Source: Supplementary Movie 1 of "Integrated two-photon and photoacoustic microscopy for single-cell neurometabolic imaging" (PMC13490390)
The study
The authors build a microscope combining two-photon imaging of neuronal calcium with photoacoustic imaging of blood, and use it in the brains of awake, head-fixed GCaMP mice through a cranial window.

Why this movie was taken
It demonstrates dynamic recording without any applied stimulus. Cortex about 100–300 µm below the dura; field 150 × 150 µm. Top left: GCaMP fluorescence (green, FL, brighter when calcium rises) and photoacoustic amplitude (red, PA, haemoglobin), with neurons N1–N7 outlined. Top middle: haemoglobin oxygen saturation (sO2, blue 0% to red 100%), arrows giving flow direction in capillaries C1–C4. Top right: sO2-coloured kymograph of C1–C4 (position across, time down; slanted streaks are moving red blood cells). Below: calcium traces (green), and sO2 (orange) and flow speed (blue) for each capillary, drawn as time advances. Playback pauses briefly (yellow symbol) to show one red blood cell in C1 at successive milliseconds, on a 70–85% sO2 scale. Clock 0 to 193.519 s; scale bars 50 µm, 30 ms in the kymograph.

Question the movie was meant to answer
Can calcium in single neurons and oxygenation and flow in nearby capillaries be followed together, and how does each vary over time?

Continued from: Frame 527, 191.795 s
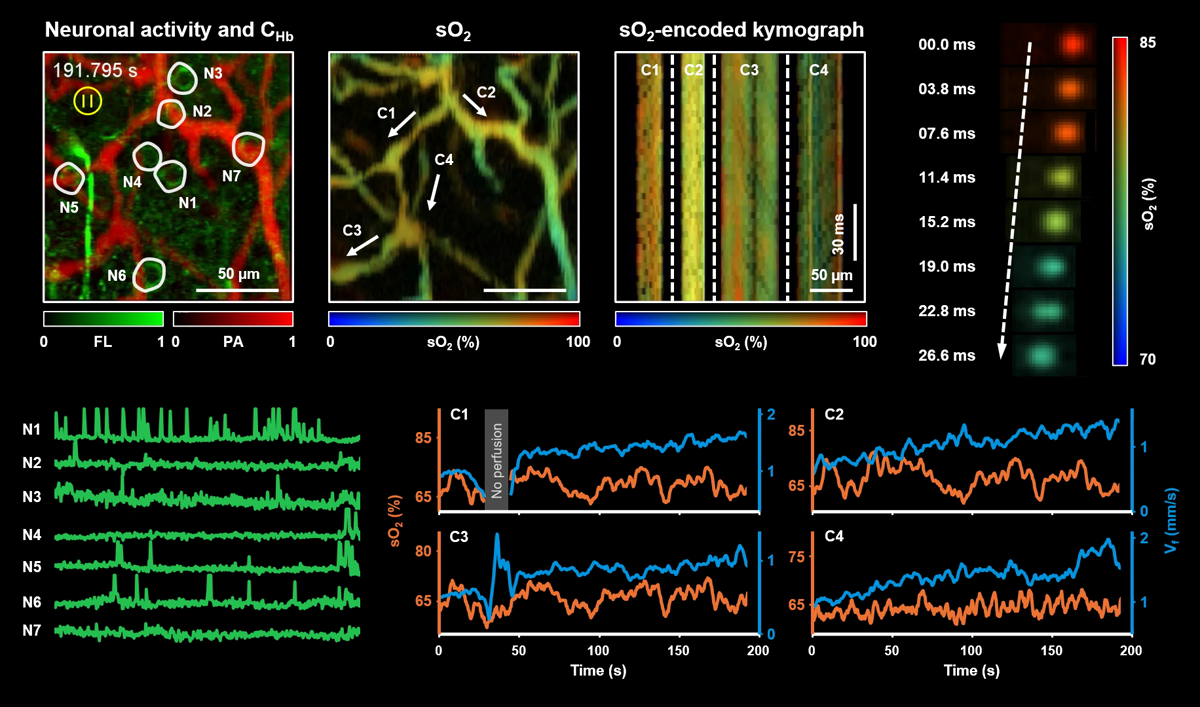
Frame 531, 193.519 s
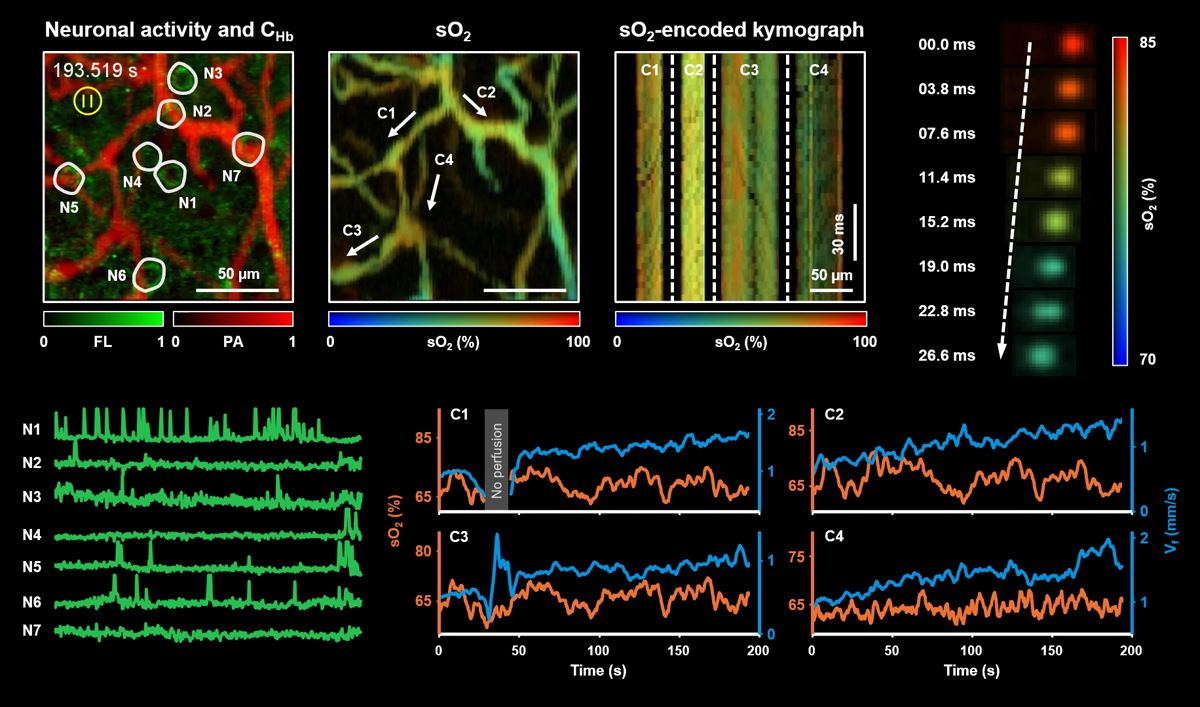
The thin process beside N5 ends its second calcium transient: most of its length dims within about 0.4 s, a thicker spot near its upper end lingers slightly longer, and by 193.5 s it has faded into the neuropil. This fits a brief dendritic event, with pumps and exchangers clearing calcium and GCaMP releasing it. The lingering spot may be a thicker segment or branch point with slower clearance. The vessels keep their positions, so a large tissue shift is unlikely, though a small focal shift could contribute. No new large somatic transient follows.

The capillaries stay perfused at nearly unchanged speeds, with C4 near 1.5 mm/s after its surge. The brief oxygenation changes in C1 and C2 are within frame-to-frame flicker.

Single-neuron calcium, capillary oxygenation and flow could thus be followed together, but their timescales differ: calcium changes within a second or so, oxygenation swings over several to tens of seconds, and flow drifts over minutes, apart from C1's abrupt stall and C4's late surge, which developed within seconds. With no stimulus and one recording, no consistent coupling emerges between these neurons and the vessels.

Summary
Neurons in this awake cortex share capillaries whose red cells unload oxygen as they pass. Calcium transients mark neuronal activity; sO2 reflects incoming saturation, delivery and extraction together. From 0 to 28 s, C1–C3 swing in oxygenation together while C1 slows. C1 then loses perfusion for about 14 s (roughly 29–43 s). C2 and C4 keep flowing, and C2's sO2 rises to about 77%, but C3 thins too and stays near 60%, because C1 probably feeds it through a thin linking capillary that empties and refills with them. Red cells return in stutters, and C1 settles near 1.3 mm/s, faster than before. Flow then drifts upward in most vessels over minutes. Oxygenation in C1–C3 dips again near 95 and 142 s, and after about 168 s, without perfusion failing; the parent vessel and several other capillaries dip too, and C4 follows weakly. N1 fires often until about 167 s; N5 and N6 fire sporadically and N7 stays nearly flat. C4 surges to about 1.9–2 mm/s near 185 s, when N4 and N5 become strongly active. By 193.5 s C4 has slowed to about 1.5 mm/s.

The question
The movie clearly answers the first part: calcium in individual neurons and sO2 and flow in nearby capillaries can be followed together. The 32.325 s frame shows C1 stalled while C2 and C4 keep flowing; the 104.302 and 162.487 s frames show oxygenation changing without matching speed changes. The completed traces at 193.519 s show distinct timescales: brief calcium transients, oxygenation swings over several to tens of seconds, and flow drifting over minutes apart from abrupt events. How the variables influence one another is answered only partly. No consistent coupling appears, but one unstimulated recording of seven marked neurons cannot exclude it: unmarked cells in the same field also fire, and distant activity, breathing and arousal were not measured.

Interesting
C1 stalls, briefly passes red cells and empties again before reopening. A leukocyte plug or pericyte constriction could do this. The stall is certain, its cause unknown. Labelling neutrophils and pericytes would separate the two, and neutrophil depletion should make plug-driven stalls rarer.

C1–C3 desaturate together, repeatedly, with their parent vessel and several other capillaries, sometimes as flow rises; after the stall C4 takes part with a smaller amplitude. Less saturated inflow or greater upstream extraction could explain this, and a change in arterial oxygen is possible, since respiration affects brain oxygenation in awake mice [PMC8282088]. I am confident of the shared timing, moderately of an origin outside these capillaries. Measuring sO2, diameter and flow along the feeding arteriole, with respiration and pupil size, would test it.

C4 begins accelerating near 163–165 s, before an unmarked neuron beside N6 fires near 169 s and before N4 and N5 become active after 179 s. Arousal could drive both in sequence, or unseen neurons could drive the flow. The order is clear here, but it happened once. Wider calcium imaging with pupil and movement tracking over many spontaneous surges would show whether it recurs.

